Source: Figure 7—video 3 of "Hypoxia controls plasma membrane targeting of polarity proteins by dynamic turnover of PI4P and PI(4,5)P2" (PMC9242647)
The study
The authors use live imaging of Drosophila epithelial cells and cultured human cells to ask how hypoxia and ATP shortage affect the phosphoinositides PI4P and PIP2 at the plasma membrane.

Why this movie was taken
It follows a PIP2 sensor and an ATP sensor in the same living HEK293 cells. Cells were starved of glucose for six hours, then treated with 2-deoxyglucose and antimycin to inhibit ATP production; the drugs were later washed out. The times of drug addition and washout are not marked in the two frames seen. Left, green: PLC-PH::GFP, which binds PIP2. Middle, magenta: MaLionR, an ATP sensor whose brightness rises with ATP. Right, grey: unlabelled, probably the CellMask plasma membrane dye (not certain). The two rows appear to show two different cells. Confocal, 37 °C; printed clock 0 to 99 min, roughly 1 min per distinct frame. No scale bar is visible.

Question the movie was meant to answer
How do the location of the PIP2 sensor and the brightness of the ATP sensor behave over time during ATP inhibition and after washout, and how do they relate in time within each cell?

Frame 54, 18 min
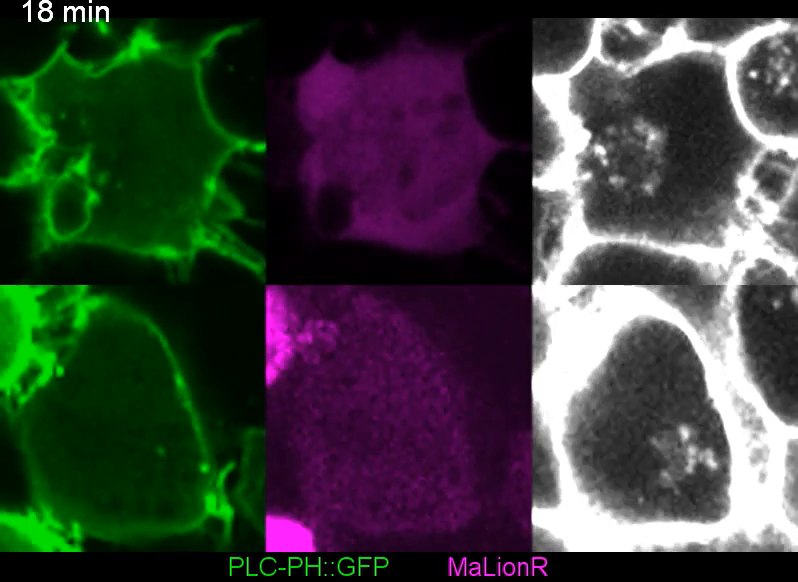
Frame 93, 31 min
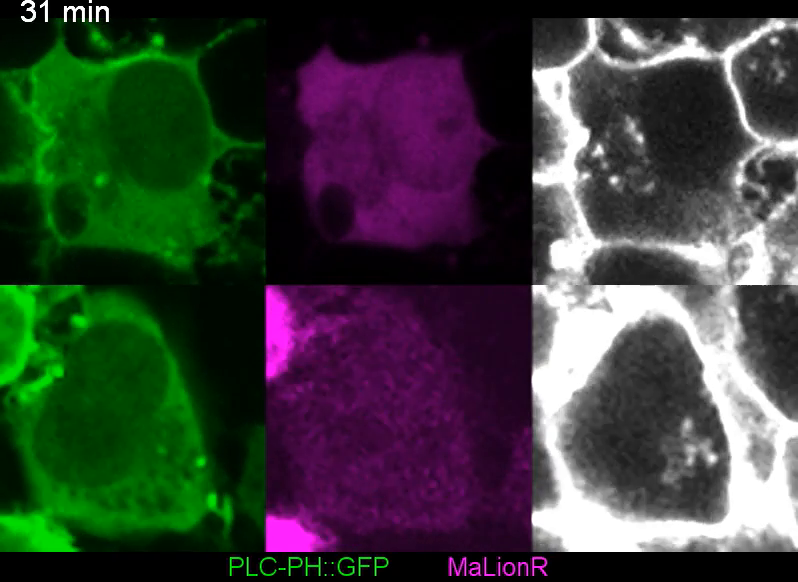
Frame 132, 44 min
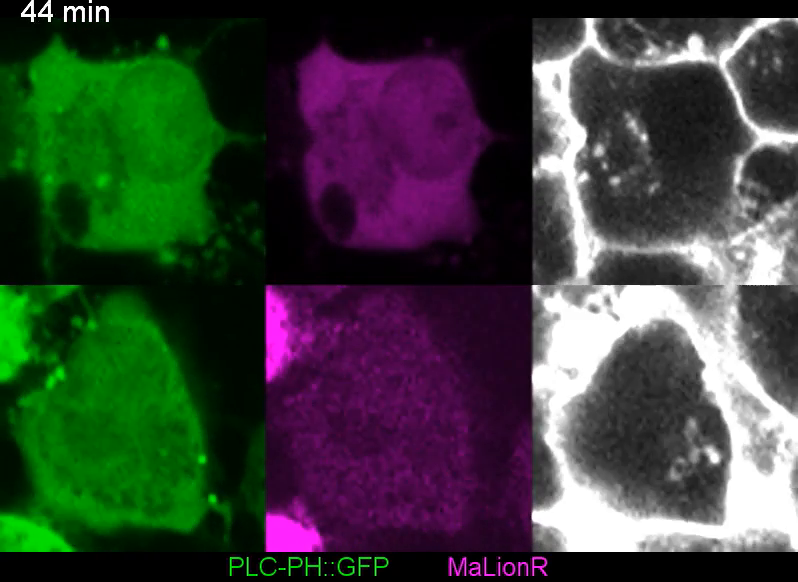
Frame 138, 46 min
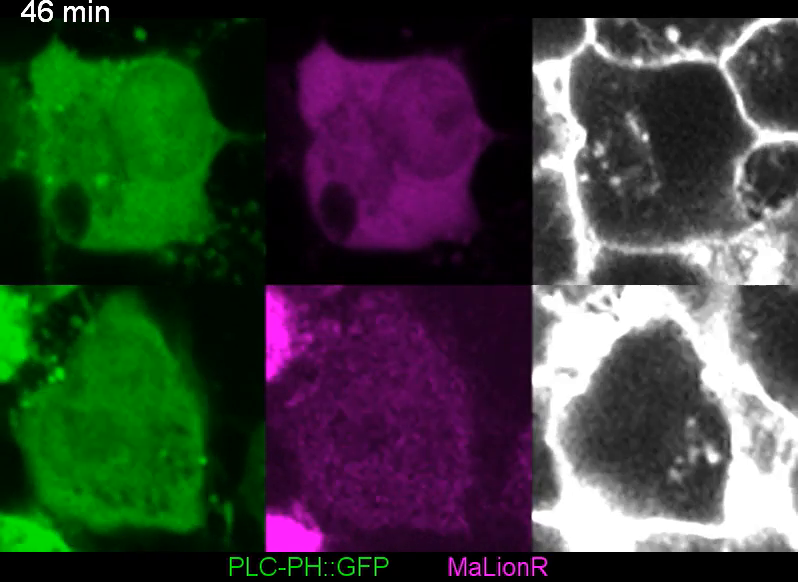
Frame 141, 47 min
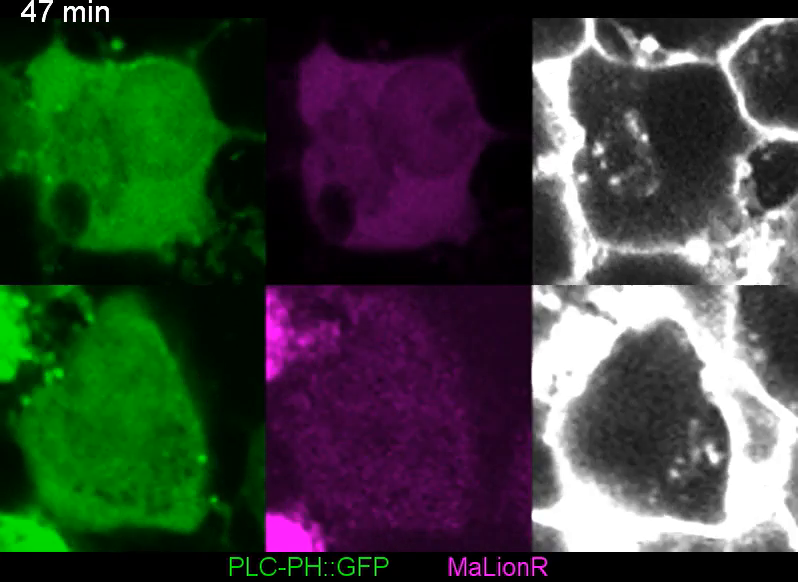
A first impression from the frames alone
PLC-PH is kept out of the nucleus while it fills the cytosol, then enters abruptly. Seen: at 28 to 31 min the upper nucleus is a sharp dark disc in an already bright cytosol; by 34 to 36 min it matches or exceeds nearby cytosol. The lower nucleus fills more gradually. Inference: a barrier or active export holds the sensor out, then fails well after the ATP drop, so entry is not just a consequence of release from the membrane. My earlier notes record a similar sudden entry of two sensors in a companion movie, which favours a late, cell-specific change in nuclear envelope permeability. Loss of export or IP3 binding remain alternatives.

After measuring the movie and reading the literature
Two energy-starved cells' nuclei suddenly admit lipid sensors
In 2 of 4 measured energy-starved human cells, a lipid sensor that had been kept largely out of the nucleus entered it within one to two minutes, while a third cell filled slowly and a fourth showed no step; why this happens was not tested.

Whether the nuclear barrier itself fails could not be tested: these movies hold no size markers, transport reporters or envelope label. What can be counted is a nuclear step in 2 of 4 measured cells.

When HEK293 cells lose ATP, PLC-PH::GFP leaves the plasma membrane and spreads into the cytosol. In the upper cell of the main movie the nucleus stays dark at first, at about half the cytosolic brightness. Between 32 and 34 min it rises from 0.52 to 0.93 of cytosol in two one-minute steps, while cytosol hardly changes. These steps are more than ten times the usual scatter and confined to the nucleus. The ATP sensor shows no step there, though its nuclear ratio drifts up before entry and down after it, unexplained.

The lower cell fills gradually, from about 0.5 to 0.9 between 27 and 45 min. One slow rate describes it well, so ordinary diffusion after membrane release suffices. The first reader's sudden barrier change does not apply to it.

In the companion two-sensor movie, one cell was measured. P4M x2::GFP jumps from 0.27 to 0.63 of cytosol, and PLC-PH::RFP from 0.72 to 0.88, between the same two time points. Joint entry of sensors with different ligands favours a change at the nuclear barrier over an IP3 effect. Bleed-through into red was not measured, so the P4M step is the firmer part. Against generality, a P4M cell in video 2 shows no step, and the paper's supplement shows P4M excluded at 64 min.

The leading explanation is a sudden permeability rise, about 50%. The upper nucleus shrank about 12% beforehand, which is only suggestive. Sudden loss of active export is the main rival, about 30%. With out-of-focus membrane light allowed, it fits the pre-step data as well as slow entry. Its cost is a passive permeability about tenfold above the lower cell's, and export of both sensors. Loss of RanGTP should tighten pores rather than open them (PMC4375889).

After washout the upper nucleus empties within two minutes as sensor returns to the membrane; the P4M nucleus empties more slowly. Neither observation separates a leaky barrier from resumed export.

The paper does not report the event. Figure 7 and both its supplements were viewed; the printed frames skip the transition. The nearest opened study found pore radius unchanged after antimycin. What remains new is the abrupt entry in two cells, not its mechanism. Ten keyword searches cannot establish that it is unpublished. Graded inert proteins and NLS/NES reporters, imaged every few seconds with an envelope label, would decide.

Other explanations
1) Sudden loss of active export (or a switched-on import) after energy/Ran collapse, about 30%. For: late timing, steady exclusion; pre-step data with haze fit slightly better; whole-trace rms 3.7 against 2.1 for a two-phase model that has more free parameters, so fit alone does not decide. Against: needs about tenfold different passive permeability between two cells, and export of both P4M and PLC-PH in the video 4 cell. 2) Ran/importin-beta change in pore permeability: in permeabilised cells absence of RanGTP makes pores tighter, the wrong direction (PMC4375889); under 5%. 3) Slow diffusion after membrane release: fits the lower cell, rejected for the upper cell (rms 11.8). 4) Nuclear binding sites or IP3 effects: do not predict joint P4M entry; about 5%. 5) Focus, drift, bleaching or bleed-through: in the upper cell gain is nuclear only and MaLionR is flat; in video 4 focus was not tested separately and green-to-red bleed-through was not measured, so the smaller RFP step is weaker evidence; about 10%.

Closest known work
Nearest opened: PMC12945098. Same insult (antimycin or azide with deoxyglucose, human U2OS cells), but STORM of fixed cells finds pore radius unchanged and gives no live sensor leakage or timing; it does not support pore widening. Left as new: an abrupt 1-2 min nuclear entry of lipid sensors during ATP inhibition in 2 of 4 measured HEK293 cells. PMC4375889 (opened): Ran and importin-beta tune passive pore permeability; permeabilised cells. PMC2755470 (opened in passages): PIP2 probe comparison; no ATP depletion or abrupt entry. Abstracts only: PMC7614780 (nuclear force raises pore permeability); PMC9617480 and PMC13761373 (nuclear envelope rupture); PMC3694102 (ATP depletion compacts chromatin). From memory, unverified: PLCdelta1 nuclear export signal and calcium-linked nuclear entry with nuclear shrinkage.

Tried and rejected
Constant-rate entry for the upper cell (rms 11.8). Entry front: none resolved. MaLionR as inert size control: already nuclear, so uninformative. Pre-step slow leak as proof against export: failed, the haze model fits equally well or slightly better. First nuclear-area threshold leaked into the whole panel from frame 90 and was replaced. Video 2 lower cell: late P4M ratio rise 0.44 to 0.75 comes from falling cytosol plus gradual nuclear rise 24 to 32, no step. The red-channel drop at 46-47 min is in the upper cell and less strongly in the lower panel; cause not established. Not measured: the second cell in video 4, the upper cell of video 2, and bleed-through.

